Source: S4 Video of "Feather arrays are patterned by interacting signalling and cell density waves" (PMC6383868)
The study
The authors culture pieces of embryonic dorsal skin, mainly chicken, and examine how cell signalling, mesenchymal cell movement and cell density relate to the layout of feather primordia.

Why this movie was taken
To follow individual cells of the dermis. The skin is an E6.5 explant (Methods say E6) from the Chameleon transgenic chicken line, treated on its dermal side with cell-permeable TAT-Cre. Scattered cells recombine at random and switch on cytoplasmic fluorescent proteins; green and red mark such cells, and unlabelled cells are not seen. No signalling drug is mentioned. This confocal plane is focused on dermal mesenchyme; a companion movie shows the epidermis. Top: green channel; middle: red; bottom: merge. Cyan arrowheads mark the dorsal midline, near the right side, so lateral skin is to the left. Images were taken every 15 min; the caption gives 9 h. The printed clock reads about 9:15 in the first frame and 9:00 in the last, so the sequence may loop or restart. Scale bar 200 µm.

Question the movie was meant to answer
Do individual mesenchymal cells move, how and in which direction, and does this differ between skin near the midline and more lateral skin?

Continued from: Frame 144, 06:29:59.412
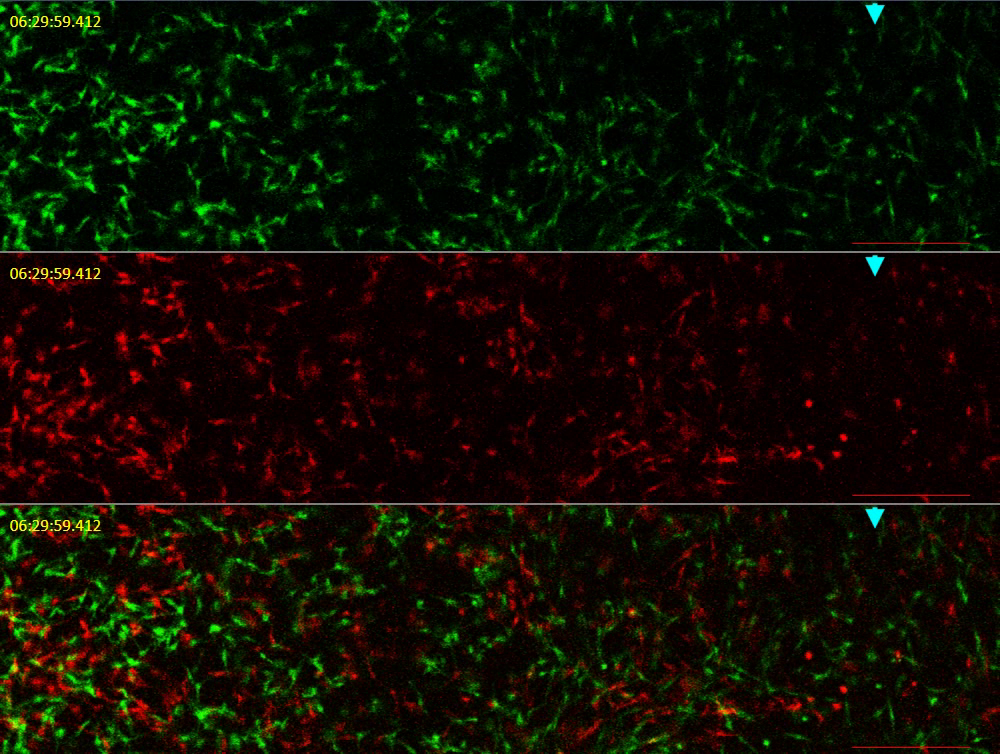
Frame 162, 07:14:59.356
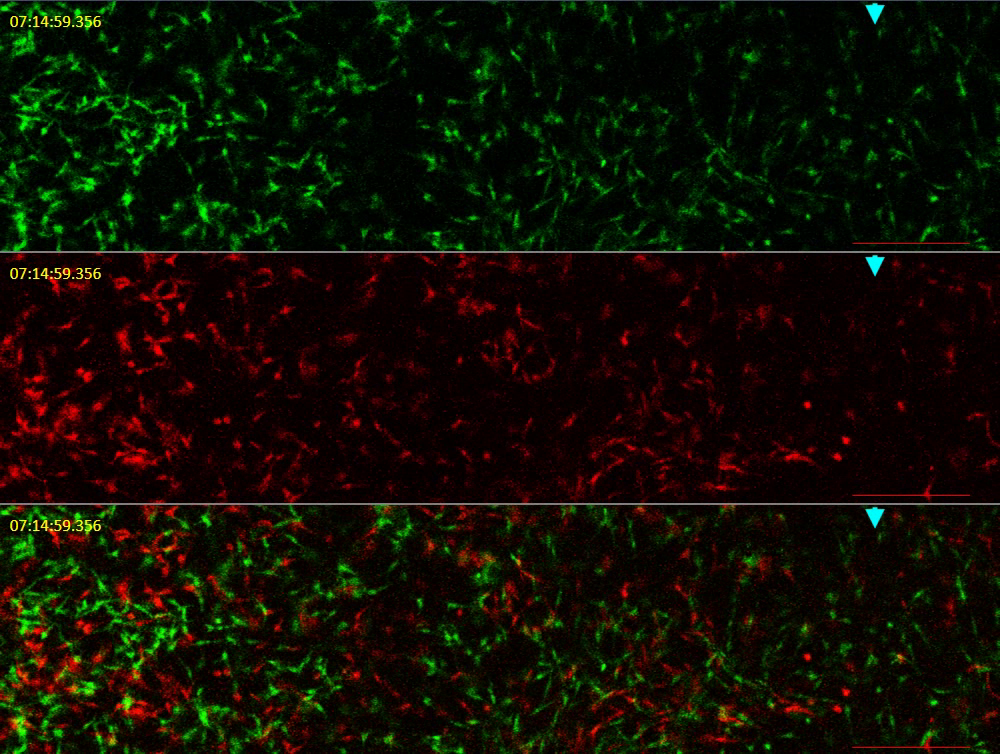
Lateral dermal cells are dividing, so proliferation is adding cells among those that crawl and reshape. A red-reporter spindle, elongated until 6:45, is a bright, rounded body at 7:00, as expected when a mesenchymal cell retracts its processes for mitosis. By 7:15 two small, similar bodies lie about 14 µm apart in its place; their matching size, brightness and position mark them as daughters. A second red-reporter cell farther lateral goes from compact at 7:00 to two bodies at 7:15. A nearby compact green-reporter cell becomes a short bright rod at 7:00, then gives way to smaller, thinner bodies; that may be another division, less securely.

The loose, hollow red-reporter ring seen at 6:30 scatters by 7:15, while a similar curved outline appears in intermediate skin, supporting the view that such figures are temporary contacts. Near the midline, compact red-reporter cells move about 4–6 µm, again mostly along the midline in one direction, and spindles farther out form a clearer crossing. Lateral mesenchyme now drifts about 3 µm per hour toward the midline and intermediate mesenchyme about 3 µm per hour away from it. They are being carried together, but no condensation is evident where they meet.

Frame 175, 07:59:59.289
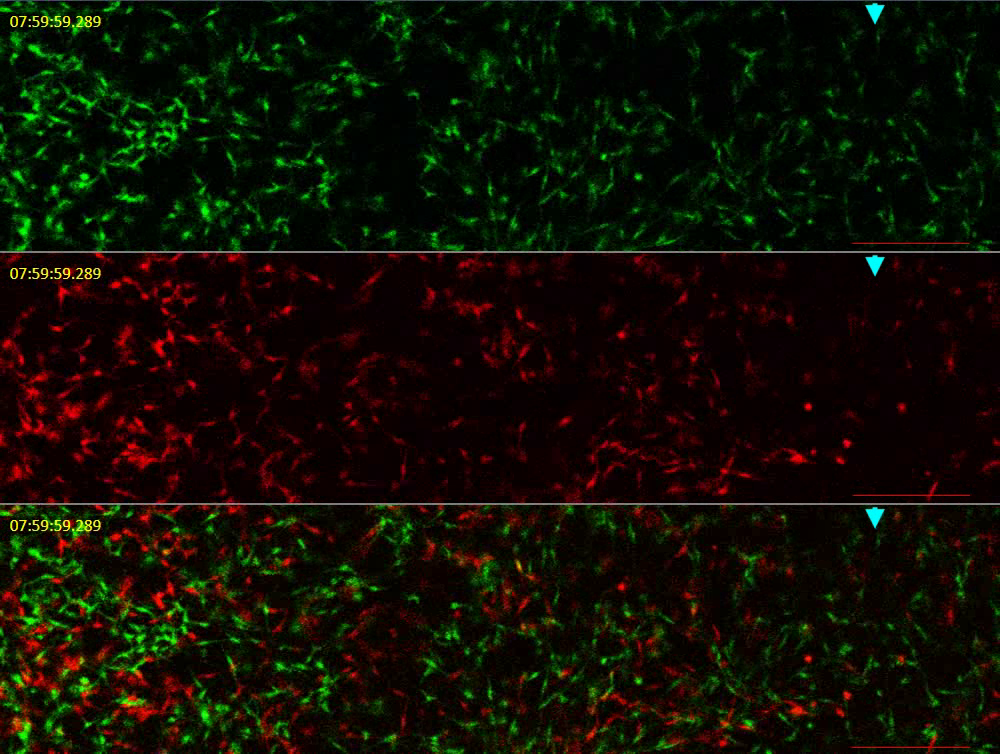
The lateral dermal cells keep remaking contacts within a slowly deforming sheet. Green-reporter cells join into a hooked strand around a small gap by 7:30, and by 8:00 it has given way to a branched mesh; green-reporter signal in this patch, once slightly below the lateral average, is now about 1.7 times it. Red-reporter cells nearby, closer to the midline, lengthen and link into curved chains from 7:45, probably by extending processes along matrix or neighbours, though a shift in depth could also expose them. The two daughters seen at 7:15 stretch out and separate to about 20 µm by 7:30 and 27 µm by 7:45, as expected of cells respreading after mitosis. A lateral green-reporter cell rounds at 7:30 and has split by 7:45.

In intermediate skin, the curved red-reporter outline opens partly by 8:00 but is still recognisable. Near the midline, four compact cells shift about 4–8 µm in nearly the same direction, with the surrounding mesenchyme, while the spindle crossing persists. Intermediate mesenchyme moves about 5 µm per hour away from the midline and lateral mesenchyme about 4 toward it. Opposite drift on either side of a line is hard to explain by stage movement and suggests contraction between them. No condensation is evident.

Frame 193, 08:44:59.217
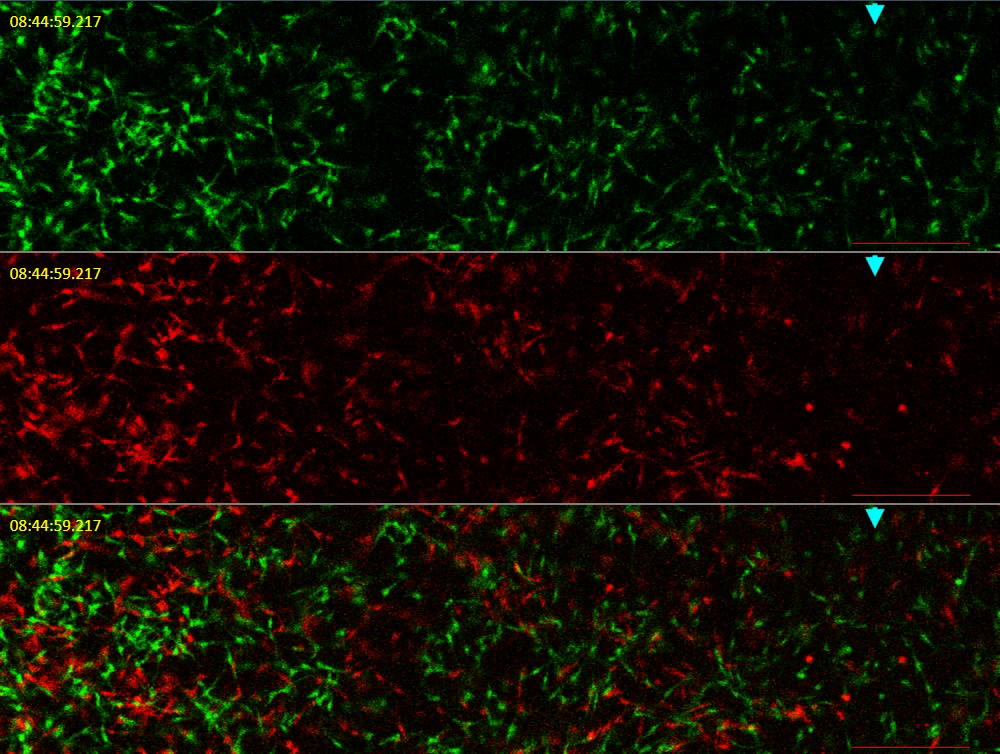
The lateral dermal cells are still rebuilding contacts. The curved chains of red-reporter cells break into shorter, separate bodies between 8:15 and 8:30. A nearby red-reporter group stays in place but bears a fan of short processes by 8:45, probably cells probing matrix and neighbours. The green-reporter mesh persists and looks rounder, while more lateral cells outline a ring about 60 µm across by 8:45. The mesh is the more interesting candidate for early gathering. It was not simply a patch of heavier labelling from the start, because its signal has risen well above that of its surroundings. Yet red-reporter cells are no denser there than elsewhere in lateral skin, so crowding of green-reporter cells alone, perhaps including sisters, is as likely as a general condensation.

In skin about 0.4 mm from the midline, a green-reporter cell is round at 8:00, is splitting at 8:15, and its daughters are about 40 µm apart at 8:30. Across the midline, a bright green-reporter body at 8:45 has rounded where a spindle lay, probably for mitosis.

Near the midline, compact red-reporter cells move only about 1–4 µm, continuing the slow drift along the midline. Lateral mesenchyme drifts about 4 µm per hour toward the midline and intermediate mesenchyme about 3 µm away.

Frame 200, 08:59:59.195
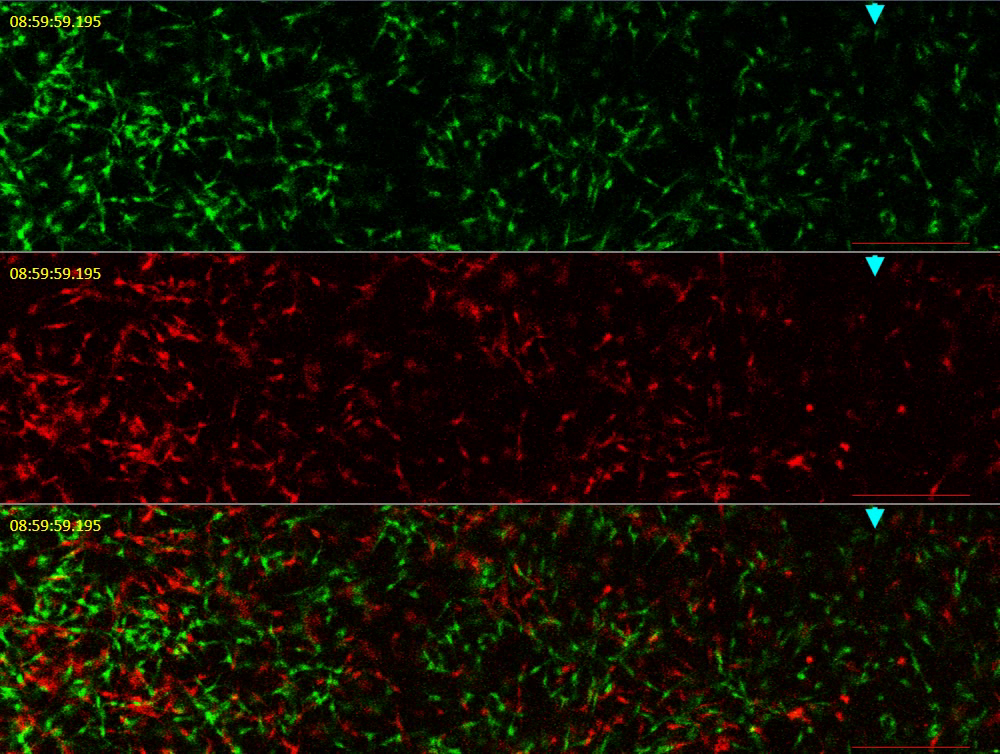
The lateral dermal cells are still trading contacts at the end of the sequence, without gathering into a lasting, regularly spaced condensation. Within 15 minutes the 60 µm outline of green-reporter cells opens into a loose patch of branched cells, so it was another temporary contact. The fan in the red-reporter group gives way to several separate, similarly slanted spindles; it was probably made partly of neighbouring cells, rather than only of probing processes as I suggested. The green-reporter mesh keeps its place but changes its internal links, so it remains a weak candidate for gathering.

Across the midline, the rounded green-reporter body has become two small bodies about 22 µm apart, lined up parallel to the midline: the cell has divided.

Over nine hours three kinds of movement are layered. Cells wander individually without a fixed heading; divisions in lateral, intermediate and midline skin produce daughters that quickly separate; and the tissue creeps. Near the midline two compact red-reporter cells have been carried 55–60 µm along it, and a third about 43 µm in under seven hours, while one body has stayed within about 5 µm. Lateral mesenchyme has drifted about 1–4 µm per hour toward the midline.

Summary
The dermis is a loose mesenchyme in which fibroblast-like cells extend processes, probably by actin assembly, gripping and releasing matrix and neighbours. The sequence opens with its 9:15 end state, then runs from 0:00 to 9:00. Three movements are layered. Cells wander individually: bridges, streaks and small rings form and dissolve, often within 15–60 minutes, while a few last longer. Cells divide throughout, at least 15 times clearly among labelled cells, from 0:15–0:30 to 8:45–9:00, in lateral, intermediate and midline skin. A spindle rounds, splits within about 15 minutes, and its daughters go from about 14 to 27 µm apart in the next half hour. The tissue also creeps: lateral mesenchyme mostly 1–4 µm per hour toward the midline, medial mesenchyme about 1–4 along it, and intermediate mesenchyme first toward the midline, then, after about 4:15, along and away from it. Compact medial cells are carried 40–60 µm; one body that stays within 5 µm is the exception. No lasting, regularly spaced condensation is evident, though a lateral green-reporter mesh persists at 9:00. In other work, dermal cells gather under FGF and related signals (PMC6448946); this movie does not report signalling.

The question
Individual mesenchymal cells do move. Relative to their neighbours they shift about 8–10 µm in one hour and 11–15 µm in two, less than doubling, close to an undirected random walk. Added to this is a weak shared heading that differs with position: toward the midline laterally, along the midline medially. The companion epidermal movie, apparently the same explant, shows medial and intermediate epidermis moving in much the same pattern, so the heading is best read as tissue deformation carrying cells, not directed migration. Individual motility is about a quarter lower near the midline than far laterally, but cells there are dimmer and sparser, 15-minute gaps favour slow, traceable cells, and depth is not recorded. The medial–lateral difference is therefore mainly one of tissue movement, with at most a modest difference in wandering.

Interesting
1. Lateral and more medial mesenchyme drift toward each other, meeting about 0.36 mm from the midline until 4:30 and about 0.7 mm afterwards; the epidermal meeting line also shifts outward, from about 0.43 to 0.6 mm. Contraction at an advancing patterning front could do this, as could relaxation or curling of the explant. The convergence is fairly certain, its cause a guess. Other explants contract without altering feather position or timing (PMC6448946). Test with several explants, an EDA or FGF reporter, and laser cuts.

2. Newborn daughters separate quickly, and the few divisions near the midline split roughly parallel to it. In other work on mouse and Chameleon chick skin, newly divided mesenchymal cells move faster than others, and mitotic displacement follows tension (PMC10553821). The separation is certain here; the orientation rests on four cells. Test by tracking all nuclei in stretched and relaxed skin.

3. Medial green-reporter cells lie preferentially along the midline early on, an alignment that falls by about half by 6–9 h, with red-reporter cells losing theirs too. Their body length and the image sharpness hardly change, so a focal shift is unlikely. Matrix or tension may be reorganising. Confidence is moderate. Test with fibronectin imaging.

4. The lateral green-reporter mesh rises from about 0.9 to 1.6 times the lateral average signal, but red-reporter cells do not gather there. It may be an early aggregate or local crowding of one label. Confidence is low. Test with all-nuclei labelling.

